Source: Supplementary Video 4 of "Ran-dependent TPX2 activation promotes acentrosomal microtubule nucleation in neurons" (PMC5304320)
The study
The authors use cultured mouse hippocampal and cortical neurons to ask where microtubules form in post-mitotic neurons, and whether the small GTPase Ran and the microtubule-associated protein TPX2 play a part.

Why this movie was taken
It tests acute interference with Ran signalling, using importazole, a cell-permeable compound that interferes with the RanGTP-importin-β interaction. Dissociated cortical neurons from E18 mice were transfected with EB3-mCherry before plating and filmed live after 4 days. EB3-mCherry (shown in greyscale) binds growing microtubule plus ends and appears as moving comets. The same field is shown first before (label "Before") and then after (label "After") importazole, one segment following the other; the paper gives 15 µM for this experiment. Images were acquired every 500 ms over 2 min in each segment. The printed clock ends at 0:01:59 in "After" and appears to restart for that segment; the exact gap between segments is not given. 60x objective, 561 nm laser. Scale bar 10 µm. A separate movie shows the DMSO control.

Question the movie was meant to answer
Do the number, speed, duration or location of EB3 comets in the neuron differ between the two segments, and if so, where?

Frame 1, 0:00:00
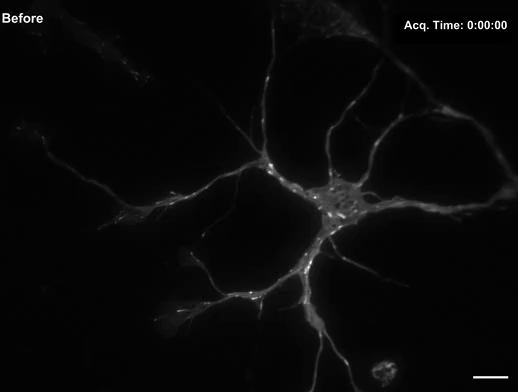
This cortical neuron has left the cell cycle but is still building its microtubule network, which supports its processes and carries motor-driven transport. EB3-mCherry binds the stabilising cap at growing plus ends, so each bright dash marks a microtubule that is polymerising, while unbound EB3 probably accounts for much of the dim fill in soma and neurites. A comet appears when a microtubule nucleates or a shrinking one is rescued, and disappears when growth stops, so comet number reflects both new starts and how long growth lasts.

In other systems, RanGTP frees factors such as TPX2 from importins, allowing them to promote microtubule assembly near chromatin in mitosis. Importazole will test whether a similar pathway supports growth in this neuron, and whether particular compartments depend on it.

Before the drug, growth is already widespread: dashes dot the soma around the darker, mottled central area, crowd the bases and branch points of the thicker processes, and reach the splayed, growth-cone-like tips of several neurites. Thinner processes carry only a few. The cell is therefore an actively polymerising baseline, with tips far from the soma also containing growing ends. A single frame cannot give comet direction, speed or duration, nor show where each microtubule began.

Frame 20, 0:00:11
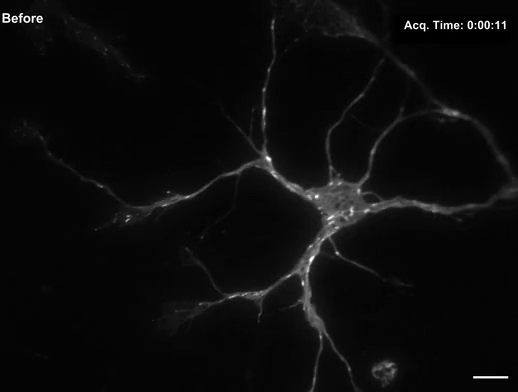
The neuron keeps its microtubule ends growing while its overall form holds steady, the dynamic steady state expected of an untreated cell. Within 11 seconds the pattern of EB3 dashes is redrawn: those at the lower edge of the soma give way to a fresh cluster where it funnels into the thick descending process. The left-hand splayed tip gains several dashes, while the lower-left tip loses its brightest ones. Much of this is travel rather than switching on and off. Along the upper-left process, its ascending branch and the descending process, individual ends advance 1–2 µm away from the soma, about 0.15 µm/s, so most of the growing plus ends there point outward.

One bright spot at the soma's edge, by the base of the upper-left process, stays put throughout, although an end growing in the focal plane would have moved. The earlier reading that every bright mark is a growing end was therefore too broad. This one could be a centrosome, where EB proteins also gather, or an EB3 aggregate. The general brightening in the last frame is cell-wide and abrupt, so it says little about polymerisation.

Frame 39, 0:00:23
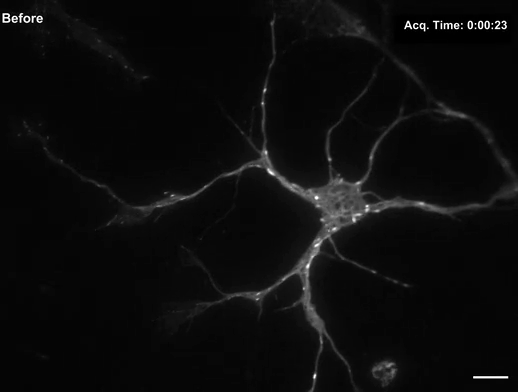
The neuron's growing ends run mainly away from the soma, and they can now be followed in several processes. At the upper-left branch point, one bright EB3 mark creeps about 1.5 µm into the ascending process, and marks at the lower soma shift about 2 µm toward the rim near the right-hand process. Other comets move outward down the descending process and along the right-hand process, while the thin lower-right process gains a row of dashes that head toward its tip. Most of these ends add about 0.1–0.2 µm/s. The dynamic microtubules here are therefore largely plus-end-out. EB3 does not report the non-growing ones, and other work finds mixed orientations in early neurites of cultured hippocampal neurons (PMC12718633).

Growth can also be short-lived. The comet cluster in the left-hand splayed ending largely vanishes within about 10 seconds, probably as plus ends stall or shrink at the periphery, or leave focus. Untreated regions can therefore empty or fill quickly, so local loss alone would not show a drug effect.

The fixed spot at the soma edge still has not moved, favouring a centrosome or aggregate.

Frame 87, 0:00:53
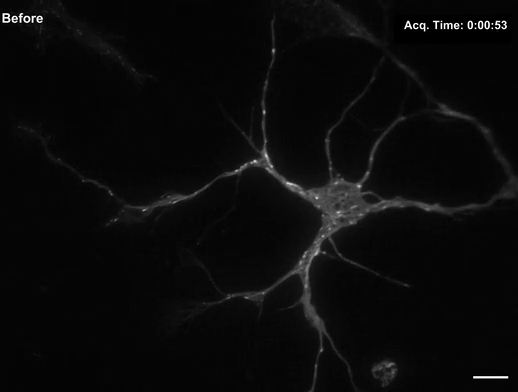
The neuron redistributes its growing ends largely by sending them along its processes, and some single growth episodes last tens of seconds. One comet from the cluster at the lower soma rim enters the right-hand process and advances about 4 µm in these 30 seconds, roughly 0.13 µm/s, while the rest of that cluster fades. EB3 dashes multiply along the upper-left process, and several travel outward through its branch point into the left-hand branch. Just past the fork of the descending process another comet moves away from the soma at about 0.2 µm/s.

Not every end points outward. From about 0:41 a comet in the ascending process moves toward the soma, covering about 3 µm in 13 seconds and passing others that head the opposite way. At least one microtubule there is thus oriented with its plus end toward the soma, as expected if a young dendrite holds mixed polarity.

By the end, dashes are finer and dimmer in many places. The stationary spot at the soma edge dims too, so focus or bleaching may contribute. Because this precedes importazole, a modest fall in comet brightness afterwards would not by itself show a drug effect.

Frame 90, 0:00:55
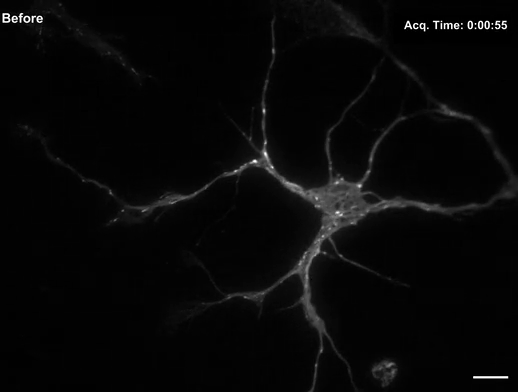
The neuron's microtubule array is nearly unchanged over these two seconds, which is too short for much travel: at the 0.1–0.2 µm/s measured earlier, a comet would advance only about 0.2–0.4 µm. What can change this fast is EB3 loading at individual ends. In the lower soma, just below the mottled central area, one or two marks brighten steadily without clear displacement. EB3 is probably accumulating there as caps start or speed up growth, though neighbouring comets converging or an end rising into focus would look the same. A mark where the left-hand branch leaves the upper-left process brightens too.

At the tip of the thin lower-right process, the terminal EB3 mark fades. In other systems EB proteins leave within seconds once growth stops, so this end may have paused or begun shrinking, or drifted out of focus. Gains and losses thus coexist before any drug, and the whole-cell dimming noted earlier has not extinguished growth.

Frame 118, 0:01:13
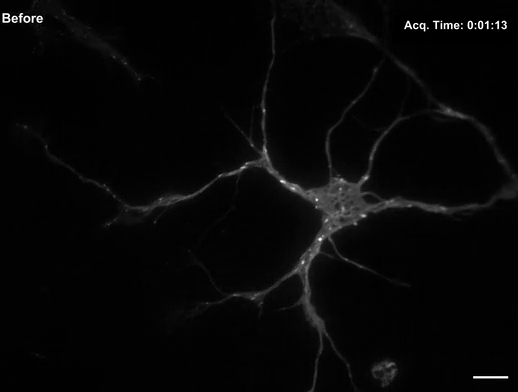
The neuron keeps carrying growth outward while new ends load near the soma. The comet that left the lower soma rim continues along the right-hand process, a second runs ahead of it, and others advance into the left-hand branch and along the lower-left branch toward its swelling, mostly at about 0.1 µm/s. These long runs show that single plus ends can grow for a minute. Dashes also reappear along the lower soma rim near the right-hand process, so a depleted region can refill within tens of seconds without treatment.

EB3 marks multiply down the upper part of the descending process from about 1:01. The brightest, at its base, more than doubles in strength between about 1:05 and 1:13 while hardly moving, so EB3 accumulates there rather than arriving as a travelling comet.

The bright pair below the mottled central area lasts at least 10 seconds with only about 1 µm of apparent shift, then fades. These ends were probably slow, tilted out of the focal plane or successive comets in one place. The fixed soma-edge spot stays put and remains bright, so bleaching alone is unlikely to explain its earlier dimming.

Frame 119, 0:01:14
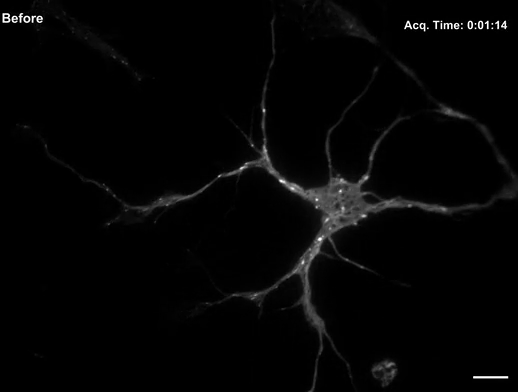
The neuron's growing ends are essentially unchanged over this second. The same EB3 marks persist in the proximal upper-left shaft, along the lower soma rim and at the base of the descending process, with no clear displacement. That fits the slow growth measured earlier, since at 0.1–0.2 µm/s a plus end would add only 0.1–0.2 µm. It also suggests that these caps last longer than a second, so the regional redistribution seen earlier builds up over many seconds.

EB3 marks look crisper in the ascending process, the left-hand branch and the thin lower-right process, while the faintest neurites and neighbouring cells dim together. Such an abrupt change across separate cells is more likely focus or image processing than new EB3 loading or microtubule loss. Counts in the thinnest processes are therefore the least reliable part of this pre-drug baseline.

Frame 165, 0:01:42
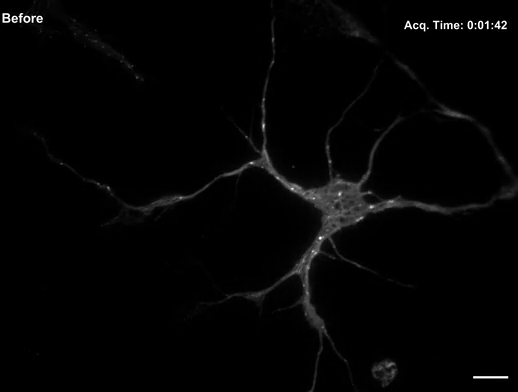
The neuron keeps polymerising microtubules, mostly outward but now slowly. Comets continue along the left-hand branch, and one in the lower-left branch slows as it reaches the swelling. The row of distinct marks along the descending process and past its fork, clearest around 1:33–1:37, creeps away from the soma at about 0.08 µm/s, so these are at least partly growing ends. The proximal upper-left shaft loses its bright EB3 dashes within about 5–10 seconds, leaving smaller, scattered ones. At the lower-left edge of the left-hand splayed ending, an EB3 mark stays almost still for 10–15 seconds and then fades, perhaps an end that stalled against the membrane and lost its cap.

The two stationary spots behave differently. The soma-edge spot fades within a few seconds from about 1:16, is absent for roughly ten seconds, and is replaced from about 1:27 by a weaker mark some 0.6 µm away. The mark at the base of the descending process stays bright throughout, so a general focus loss cannot explain this. A permanent aggregate at the soma edge is therefore unlikely; a site that repeatedly loads EB3, such as a centrosome or a place where ends grow out of plane, fits better. The descending-base mark hardly moves in 28 seconds and should not be counted as a travelling comet.

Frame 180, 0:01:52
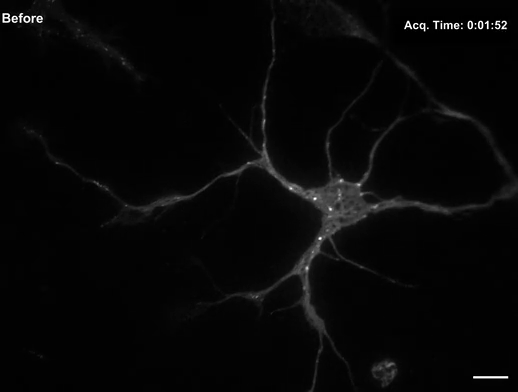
The neuron shifts growth from one side of the soma to other sites while keeping its overall form. At the base of the right-hand process, an EB3 mark brightens around 1:44, then edges roughly 1 µm outward before fading by 1:52. That fits a single growth episode at about 0.1 µm/s, probably ending when the plus end lost its cap. The neighbouring lower soma rim loses its dashes too, its second emptying before any drug.

Meanwhile EB3 builds up along the upper soma edge, where two thin processes begin, and at the swelling along the lower-left branch. A mark just past the fork of the descending process brightens in place from about 1:47, and one in the left soma flares by 1:52. With so little displacement, these could be newly loaded caps, ends tilted out of plane, or small aggregates rising into focus.

The soma-edge mark strengthens again and the descending-base spot holds, both without travelling. Across the traced processes, comets that move have slowed from about 0.12 µm/s in the first minute to about 0.08 µm/s in the second. Growth is thus already declining before importazole, perhaps from illumination or handling, and this slower pace is the fair comparison for what follows.

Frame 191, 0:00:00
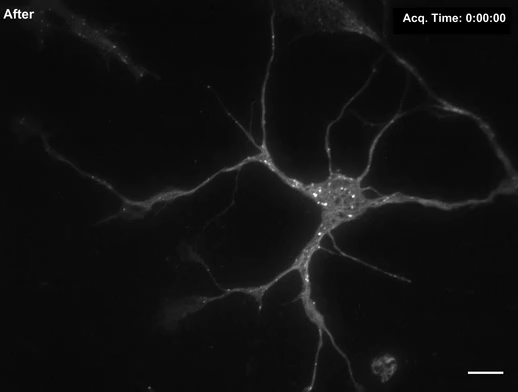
After importazole, the neuron keeps its overall form but shows a different distribution of EB3. Many bright, compact marks now crowd the soma, especially toward the upper-left process, whereas the final seconds before treatment showed only a few there. The ascending process and the left-hand neurite look smoother, with fewer bright dashes. Growth or EB3 loading may have become more soma-centred, but a single frame cannot separate new comets from stalled ends or aggregates. Neighbouring cells and background also look brighter, so some of the gain may be focus or exposure.

The arbour itself has barely changed across the unfilmed gap. The spread, growth-cone-like endings of the lower-left branches are visible again at the sites they occupied at the start of the Before segment, after fading from view during it. They give no evidence of new outgrowth, nor of collapse after the drug.

Bright marks sit again at both stationary sites, the soma edge and the base of the descending process. Return to the same places favours EB3-loading sites or persistent structures over chance comets.

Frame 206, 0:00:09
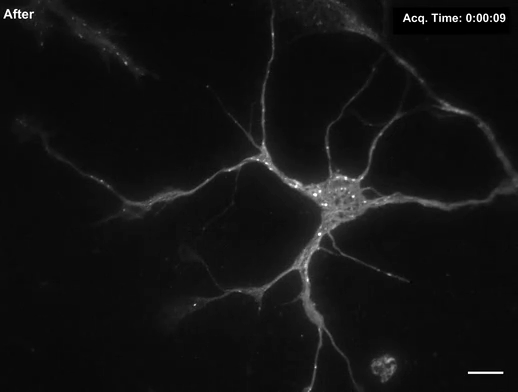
After importazole, the neuron still turns over some microtubule ends, but many of the brightest EB3 marks in its soma do not behave like comets. The group near the upper-left process and several spots in the central soma hold position for nine seconds, in which a plus end at the late pre-drug pace of about 0.08 µm/s would advance about 0.7 µm. My suggestion of more soma-centred growth is therefore weakened: these are more likely aggregates, EB3 on a stable structure, or ends growing out of plane than extra in-plane growth.

Turnover shows elsewhere. A mark at the lower soma rim disappears within about three seconds, probably as its cap is lost. Others brighten near the tip of the thin lower-right process from about 0:05, so distal ends can still load EB3, though travel is too small to resolve here. The compact mark that appears in the spread lower-left ending and stays put is weaker evidence, because similar specks lie on the bare substrate and it could be a particle. The final brightening also affects neighbouring cells, so it does not indicate added growth.

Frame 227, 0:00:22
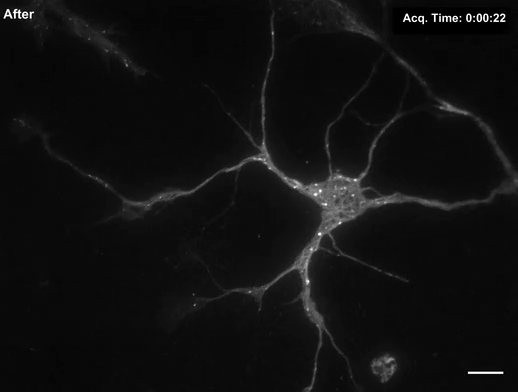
The neuron still grows some plus ends after importazole, but slowly, and the brightest EB3 marks in its soma stay put. The group near the upper-left process holds its arrangement for another 13 seconds, enough for about 1 µm of travel at the late pre-drug pace. These marks therefore look even less like ordinary in-plane growth. By contrast, a faint mark in the ascending process creeps outward by somewhat under 1 µm, so growth there is slow rather than absent.

In the lower soma, an EB3 mark emerges at the rim around 0:18 and persists to 0:22, probably a newly loaded cap. Another becomes prominent near the top of the descending process by 0:18, with only a slight outward shift. A third, below the fork, brightens almost in place, more like EB3 accumulation or a focus change than travel.

Toward the tip of the thin lower-right process, the EB3 marks dim but remain detectable and shift slightly tipward, so dimming is not a clear end of growth. Similar fading occurred before treatment, and overall brightness falls too, so it cannot be assigned to importazole.

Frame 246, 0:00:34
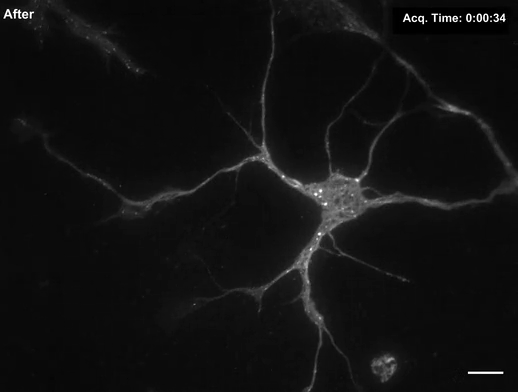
The neuron still loses and reloads EB3 at individual sites, while the few ends that travel do so slowly. The mark that emerged at the lower soma rim around 0:18 fades in place and is gone by about 0:30, so its EB3 loading lasted roughly 10 seconds, consistent with a cap lost when growth stopped. In the descending process, the mark below the fork dims over the same period with no more than a slight shift. In the ascending process a faint mark keeps creeping outward, and another starts from the upper-left branch point into the left-hand branch, each covering about 1 µm or less in 12 seconds, which is within the range of slow pre-drug comets.

The bright soma group and the spot at the top of the descending process keep both position and brightness, so a whole-cell focus change or bleaching cannot easily explain the losses. Meanwhile, EB3 strengthens where a thin process leaves the upper-right soma, without displacement. Importazole may be leaving fewer or slower comets, but pauses, losses and slowing also occurred before treatment, so these local events alone cannot settle it.

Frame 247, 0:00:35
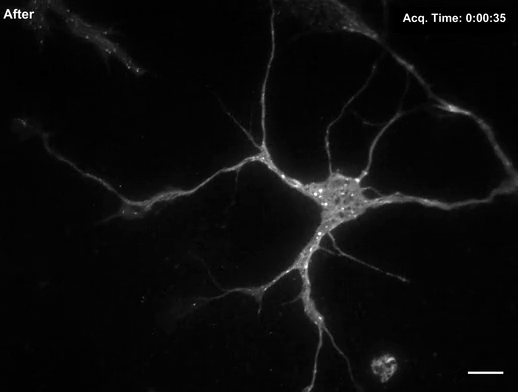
The neuron's microtubule ends show no resolvable growth or loss over this second, which is expected because even a comet at the pre-drug 0.1–0.2 µm/s would advance only about 0.1–0.2 µm. The EB3 group near the upper-left process, the spot at the top of the descending process and the mark at the upper-right soma edge all keep their positions. Such a short interval therefore neither supports nor weakens the idea that importazole slows growth.

More small EB3 marks stand out in the central soma, just below the spot at the top of the descending process, and at that process's first branch point. The neighbouring cell and the rounded body nearby sharpen at the same moment, so a focus or image-processing change is more likely than a burst of nucleation or rescue. Those extra marks should count as new growing ends only if they later travel.

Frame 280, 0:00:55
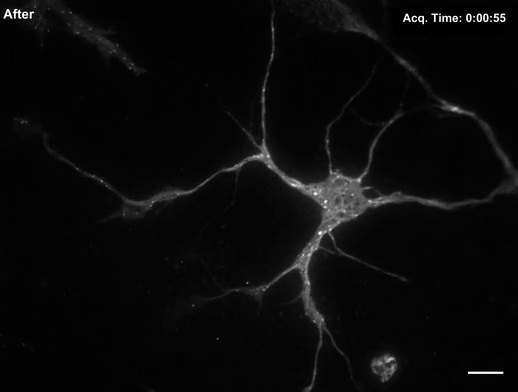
The neuron is still extending some microtubules after importazole. Around 0:36 an EB3 mark at the fork of the descending process sets off outward and covers about 3–4 µm in some 7 seconds, roughly 0.5 µm/s, before merging with marks further along. It is faster than most comets seen before the drug, so it is either an unusually fast plus end or EB3 carried on something else, but it shows that directed movement is not blocked.

Most other travel is slow. One mark moves from the upper-left branch point into the left-hand branch, joining bright EB3 marks that gather there around 0:45–0:52, and another keeps creeping up the ascending process, both at about 0.06–0.08 µm/s. The gathered marks weaken by 0:55 as the whole image dims, so their loss is not established. The mark at the upper-right soma edge brightens through about 0:42 and then fades in place, like a blocked or tilted end or a transient EB3 accumulation.

The extra marks in the central soma have mostly faded without an outward track, which gives no support for a burst of nucleation. The core group near the upper-left process and the spot at the top of the descending process persist, favouring long-lived EB3 accumulations.

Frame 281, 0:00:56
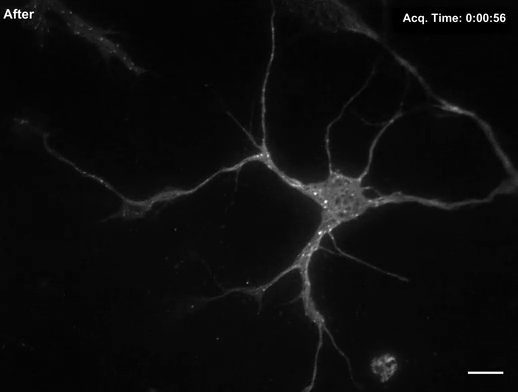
The neuron's microtubule ends show no resolvable travel over this second, as expected when a comet at the pre-drug speed would advance only about 0.1–0.2 µm. The EB3 group in the soma near the upper-left process and the spot at the top of the descending process keep their arrangement, which adds little about whether importazole slows growth.

The informative site is where the left-hand branch leaves the upper-left process. EB3 marks there stand out again, in essentially the same places as the fainter marks a second earlier. Their weakening at 0:55 was therefore at least partly a blurrier image, and these ends may still carry caps. Marks by the origin of the thin lower-right process also look crisper, while diffuse signal dims in neighbouring cells too, so neither is good evidence of new nucleation or rescue.

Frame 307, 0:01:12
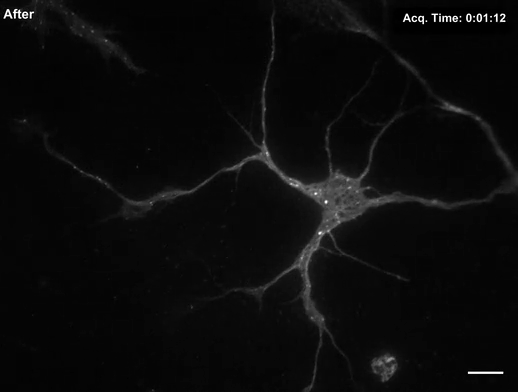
The neuron keeps renewing EB3 loading after importazole, and a few ends still grow outward, but slowly. At the upper-left branch point one EB3 mark creeps toward and into the base of the ascending process at about 0.07 µm/s, brightening as it goes, and a mark further up that process advances more slowly still. Both are probably growing plus ends.

Near the soma, loading is brief. At the lower soma rim near the right-hand process, an EB3 mark disappears shortly after 0:59. Another becomes prominent in the lower soma around 1:04–1:07, then weakens, while one just below the fork of the descending process follows a similar course. These are probably caps forming and being lost as growth starts and stops, though ends growing out of plane would look similar.

Two soma spots and the spot atop the descending process remain fixed and bright for all 16 seconds, when a comet at the late pre-drug pace would cover about 1.3 µm. Around them, smaller marks look fainter by 1:12. Reduced growth could explain that, but softer focus also hides small comets, and similar regional losses preceded treatment.

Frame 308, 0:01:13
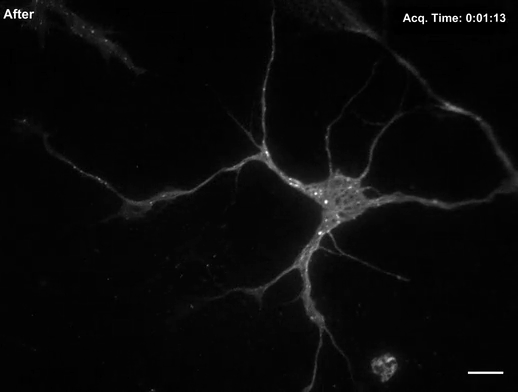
The neuron's microtubule ends show no resolvable travel over this second, as expected when even a comet at the pre-drug speed would advance only about 0.1–0.2 µm. The fixed soma spots and the one atop the descending process keep their positions, and the paired EB3 dashes in the proximal upper-left shaft persist in the same arrangement. The interval therefore says nothing new about whether importazole slows growth.

EB3 marks stand out more at the upper-left branch point and in the lower soma, but at sites already faintly marked a second earlier. The mottled soma and debris outside the cell sharpen with them, so a focus or image-processing change explains this better than a burst of nucleation or rescue. Some of the small marks that seemed to thin out by 1:12 were thus at least partly blurred, and those ends may still carry caps.

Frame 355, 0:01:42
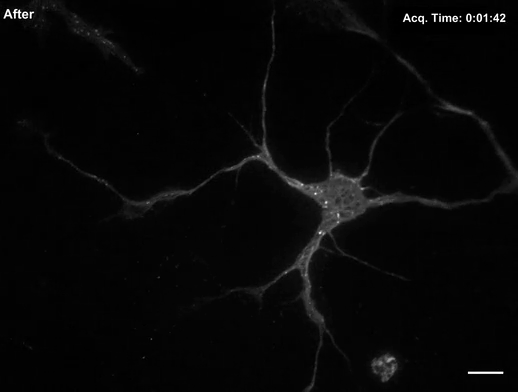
The neuron still loads EB3 onto some ends, but the strongest new accumulation, in the lower soma, hardly travels. An elongated mark there brightens from a faint spot by 1:18, peaks around 1:23 and remains, dimmer, at 1:42. Its apparent shifts of about 1 µm leave no clear net advance, whereas a comet at the late pre-drug pace would have covered about 2 µm in 24 seconds. It could be a slow or stalled end, one tilted out of plane, successive caps on a bundle, or an aggregate.

In the proximal upper-left shaft and at its branch point, the bright marks fade by about 1:25. A few reappear in the shaft around 1:37, so loading there has not ended. Further out, marks in the ascending process keep creeping away from the soma at about 0.04 µm/s, about 1 µm over the interval, so some plus ends still grow, at roughly half the late pre-drug pace. The descending process grows smoother, and the tip of the thin lower-right process dims. Fine EB3 dots remain crisp in the upper-left neighbour, so uniform blur is unlikely, although a focal tilt or bleaching could contribute. Reduced growth in the proximal processes is therefore plausible, but similar emptying occurred before importazole.

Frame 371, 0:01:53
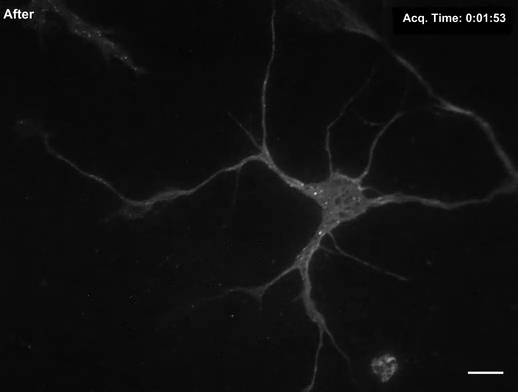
After importazole, the neuron abruptly loses EB3 from the lower-soma accumulation that had lasted since about 1:18. It falls to background within about two seconds, by roughly 1:45, without an outward track, so loading there lasted under half a minute. The neighbouring spot in the left soma drops to well under half its strength at almost the same moment, after more than a minute and a half of EB3 at that site. The spot near the upper-left process and the one atop the descending process keep their strength, so a whole-cell focus change cannot explain both losses. A permanent aggregate is less likely at the sites that faded; slow, blocked or tilted ends that lost their caps, or a local focal shift, remain possible.

The image contrast changes across the field at about 1:43, just before these losses, so their exact timing should be read cautiously.

Turnover has not ended: by 1:53, several short EB3 dashes stand out just above the fork of the descending process, where marks were fainter. They are probably newly loaded caps, from nucleation, rescue or arriving ends, but show no resolvable direction. Importazole has therefore not abolished loading.

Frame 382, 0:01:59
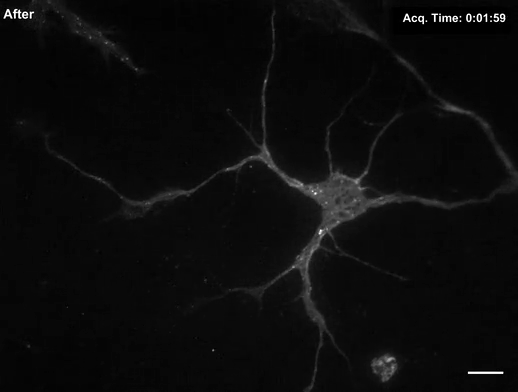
After importazole, the neuron still has EB3 on microtubule ends when filming stops, but travel is unresolved in these last six seconds, in which even a comet at the late pre-drug pace would advance only about 0.5 µm.

The fixed spot atop the descending process brightens from about 1:56 and becomes elongated or double. This could be extra EB3 loading, a new cap beside it or two overlapping spots, and contrast recovers too. Smaller marks beside the bright soma spot near the upper-left process stand out again, but the left-soma spot that dropped around 1:45 stays faint, so that loss was not just poor contrast.

A mark below the fork brightens around 1:56–1:57, then weakens in place, probably a brief cap or a focus change. Marks above the fork persist, and one in the ascending process is the latest position of an end that has been creeping outward for about a minute.

Importazole has therefore not abolished EB3 loading or outward growth. Comets that travel are fewer and slower than before: in six traced processes they move at about 0.06 µm/s in the first minute after treatment and 0.04 in the second, against 0.12 and 0.08 before. Because growth was already slowing before the drug, only the extra fall relative to a DMSO-treated cell could be credited to it.

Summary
This post-mitotic neuron keeps remodelling its microtubules, and EB3 marks the growing ends. Before importazole, comets leave the soma and run outward along nearly every process, one for about 7 µm from the lower soma rim into the right-hand process (about 0:20–1:13). Almost all traced comets move away from the soma, so the growing microtubules are largely plus-end-out; a clear exception runs inward along the ascending process from about 0:41. Growth is already slowing before the drug, from about 0.12 µm/s in the first minute to 0.08 in the second.

After importazole, the arbour persists and EB3 still loads, but the soma holds compact, near-stationary marks and travelling comets are fewer. Most that move creep outward at about 0.06, then 0.04 µm/s, as at the upper-left branch point (about 0:44–1:12) and along the ascending process. One mark past the descending fork runs much faster, around 0:36–0:43.

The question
Partly. In six traced processes, comets travelling more than about 1.2 µm number 68 and 39 in the two Before minutes and 26 and 29 in the two After minutes. In the DMSO movie, the same measurement gives 88 and 62 before and 61 and 41 after, with speeds of about 0.11, 0.08, 0.07 and 0.06 µm/s. Slowing and thinning during filming therefore happen without importazole. What differs is the change across the treatment gap: number and speed hold nearly steady with DMSO but fall by about a third and a quarter with importazole. Compact EB3 marks in the processes also drop by about a fifth across the gap only in the importazole cell, while their number in the soma is similar in both. The decline affects starts near the soma and further out alike, so no single region stands out. Moving comets do not become shorter-lived. This supports reduced and slower growth after importazole, but with one cell per condition the effect is modest. Counting only comets that travel far enough also makes number depend partly on speed.

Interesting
Two sites load EB3 without travelling in both segments. The one at the soma edge disappears for about ten seconds around 1:20 Before and returns about 0.6 µm away; the one atop the descending process builds up in place around 1:05–1:13 Before and then persists. They are not ordinary comets, and the first is unlikely to be a permanent aggregate. A centrosome or other organising site is possible. Pericentrin and γ-tubulin staining, plus nocodazole washout, would test this.

Somatic marks look rounder after treatment (0:09) than many dashes at Before 0:00. In purified systems faster-growing ends carry longer EB caps (PMC4829430), so rounder marks fit slower growth. The DMSO-treated neuron also ends with compact somatic marks, so this need not be a drug effect. Comet length and speed should be measured in three dimensions in many cells.

The pre-drug slowing, seen in both cells, is the main confounder. Illumination or a change in temperature could cause it, which is a guess; longer untreated baselines at lower light would show whether growth recovers.

